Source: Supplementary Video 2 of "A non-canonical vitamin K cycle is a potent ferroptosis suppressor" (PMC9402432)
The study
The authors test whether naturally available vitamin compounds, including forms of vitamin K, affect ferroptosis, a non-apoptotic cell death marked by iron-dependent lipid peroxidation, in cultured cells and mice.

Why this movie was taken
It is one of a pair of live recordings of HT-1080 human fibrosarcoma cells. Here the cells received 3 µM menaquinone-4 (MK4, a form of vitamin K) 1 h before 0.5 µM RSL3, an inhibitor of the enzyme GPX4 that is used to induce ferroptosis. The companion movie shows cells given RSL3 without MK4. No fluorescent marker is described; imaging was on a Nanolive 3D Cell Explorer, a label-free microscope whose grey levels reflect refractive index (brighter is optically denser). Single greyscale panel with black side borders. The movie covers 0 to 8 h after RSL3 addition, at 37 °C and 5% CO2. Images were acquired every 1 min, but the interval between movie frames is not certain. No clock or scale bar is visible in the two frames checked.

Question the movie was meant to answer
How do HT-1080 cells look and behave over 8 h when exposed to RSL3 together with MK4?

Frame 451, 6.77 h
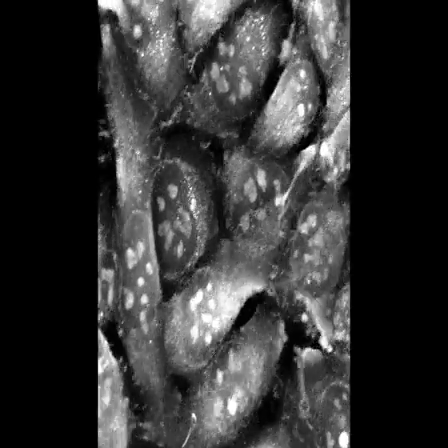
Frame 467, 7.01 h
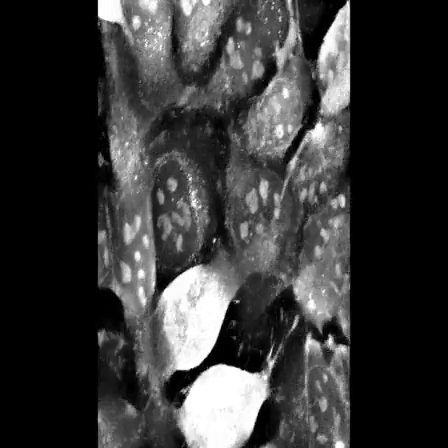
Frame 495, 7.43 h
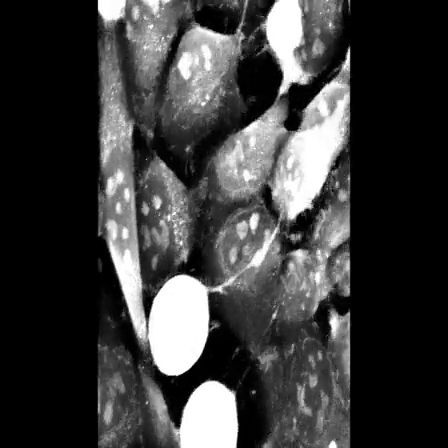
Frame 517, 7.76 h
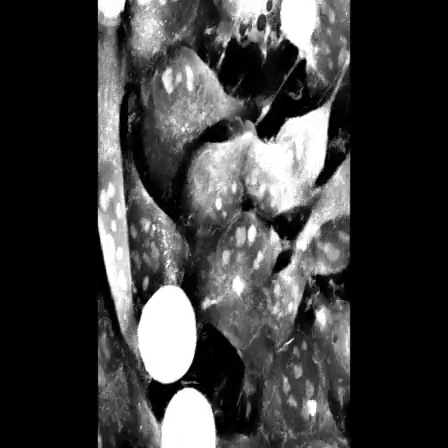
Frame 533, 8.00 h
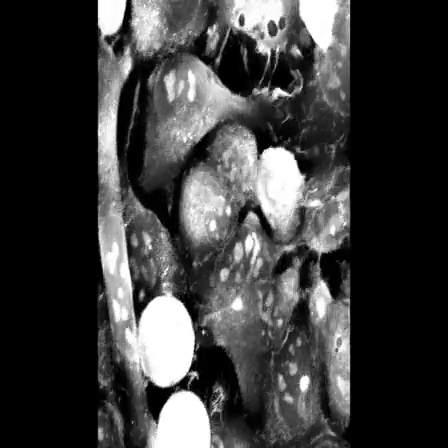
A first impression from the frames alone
Neighbouring cells round almost together, then stay undivided for about an hour. Seen: both cells densify from about 6.85 h, lose nucleoli by about 6.95 h and are smooth and saturated by 7.1 h. They remain unfurrowed at 8.00 h, without blebs or swelling. The three completed mitoses took roughly 20-35 min from nuclear loss to separation. Inference: late mitotic delay or arrest, perhaps because chronic GPX4 inhibition leaves residual lipid oxidation or stress that spares membranes but impairs the spindle or cytokinesis. Repeated imaging is another possible cause. Near-synchrony suggests sister cells or a shared local trigger. Non-lytic shrinkage is not excluded. If real, MK4 would rescue lysis without fully rescuing proliferation.

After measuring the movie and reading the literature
Two round cells stay undivided until movie's end
Two neighbouring cancer cells kept alive by a form of vitamin K round up almost together near hour 7, and the one that stays fully in view has not divided about an hour later; this may be slow cell division, but the picture is too bright to show chromosomes and the cause is untested.

Said first: the claim of mitotic delay needs chromosomes, an end point and control movies, and this file offers none of the three. What follows is one assessable cell.

HT-1080 cells given RSL3 with MK4 mostly stay alive for 8 h, and three divisions could be followed from entry to furrow. The first reader noticed two neighbours that round up near 7 h and stay undivided, and inferred late mitotic delay.

The rounding is real in 2 of 2 cells. The upper cell (A) and lower cell (B) thicken from about frame 440, lose nucleolar contrast by about frames 463-470 and become smooth dense bodies nearly together. No stage jump or splice occurs there. Staying undivided is shown for A only: it keeps an unindented outline and never falls to the size of separated daughters. B is cut by the bottom edge. A remains round for 63-70 frames, about an hour, when the film stops; the three earlier divisions took about 25-36 frames.

Is A mitotic? Somewhat more likely than not. The third division passed through the same order, dense with its nucleus visible, outline dissolved, then a dense sphere of similar size. Against this, the interiors are clipped white and no chromosomes can be seen; the same test is blank for the third division too. The first two divisions lost the nucleus before becoming dense, unlike A and B. The cell sheet is also pulling apart, dark gaps growing from 2.5% to 13%, and other cells turn dense at the same time, one with nucleoli intact. Shrinkage of A does not help, since the third division shrank as much before furrowing. Ferroptosis itself is unlikely: RSL3-only cells swell and turn granular.

Cause is untested. Light-lengthened mitosis is published in RPE1 cells (PMC10620154), and ordinary variation or crowding would also do. The companion movie offers one edge-cut mitotic cell at its start, whose outcome is unclear. I found no late complete division to serve as a timing control. Sisterhood of A and B cannot be tested.

Fig. 1d, Extended Data Fig. 1, the text passages and the peer review file speak of survival and not of division. My searches found no mitotic arrest in rescued cells. This is a weak lead: one possible slow mitosis.

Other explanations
1. Non-mitotic compaction or detachment (about 0.35 for A). For: sheet retraction, other dense bodies in the same half hour, one with nucleoli intact, nucleoli present well into densification. Against: nucleolar contrast fades before full clipping; size, sphere and fibres match M3. 
2. Ferroptotic death under way (about 0.03). Against: RSL3-only cells swell, turn granular and keep bright nuclei; A shows none of this to 8 h and B's visible part shows none. 
3. If mitotic, ordinary variation: three references cannot exclude it, though A is at least 1.7 times the slowest. 
4. If mitotic, light-induced prolongation: published for RPE1 fluorescence imaging; light dose on this label-free microscope unknown. 
5. Sister cells or shared trigger: A is followed back as a separate flat cell to about f210-222, B enters by about f386; sisterhood would predate about 3.1 h and is untestable. The other dense bodies hint at a field-wide event, but coincidence of two cells is also plausible. 
6. Division along the optical axis or outside the frame: open for B; unlikely for A, which never falls to daughter size. 
7. MK4 phototoxicity: MK-4 is called photoinstable and phototoxic in an abstract not opened further (PMC6566782); untested.

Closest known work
Nearest opened: PMC10620154 (passages): RPE1 cells under high light take longer from nuclear envelope breakdown to segregation (28.8 against about 20 min), relieved by ascorbate, without death. Same: slow mitosis during live imaging. Differs: fluorescence, another cell line, no GPX4 inhibitor, large n. Left as new: only the setting (RSL3+MK4, HT-1080), in one assessable cell of unproven mitotic state. 
PMC10551030 (passages): label-free criteria, mitosis as rounding with condensed chromosomes, death as blebbing and shrinkage; A meets the rounding criterion only. 
PMC5632912 (abstract only): oxidative stress delays prometaphase/metaphase in mouse zygotes through the spindle checkpoint; other cells, H2O2. 
PMC6481349 (abstract opening only): anti-proliferative effects of vitamin K2 in breast cancer lines; no mitotic timing in the part seen. 
Searches on GPX4/RSL3/ferroptosis with mitosis returned no report of mitotic arrest in rescued cells; a few title/abstract searches do not prove absence.

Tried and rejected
Metaphase plate by averaging: blank in A, B and also in the dividing control M3, so uninformative. A as recent daughter of M2 (would argue against mitosis): A enters from below at about f204-222, separate from M2's visible daughters; no contradiction, earlier identity unknown. Stage jump or splice at 7 h: none. Area loss as a sign of shrinkage death: M3 lost as much before dividing, so dropped. Search of the top field f340-440 for a late, complete division as a timing control: bright cells enter at the top edge, but entry and furrow are not in view, so no late reference exists. Dense body as sufficient evidence of mitosis: rejected, since another cell saturates with nucleoli intact. Oval shape as biology: rejected as probable display squeeze.

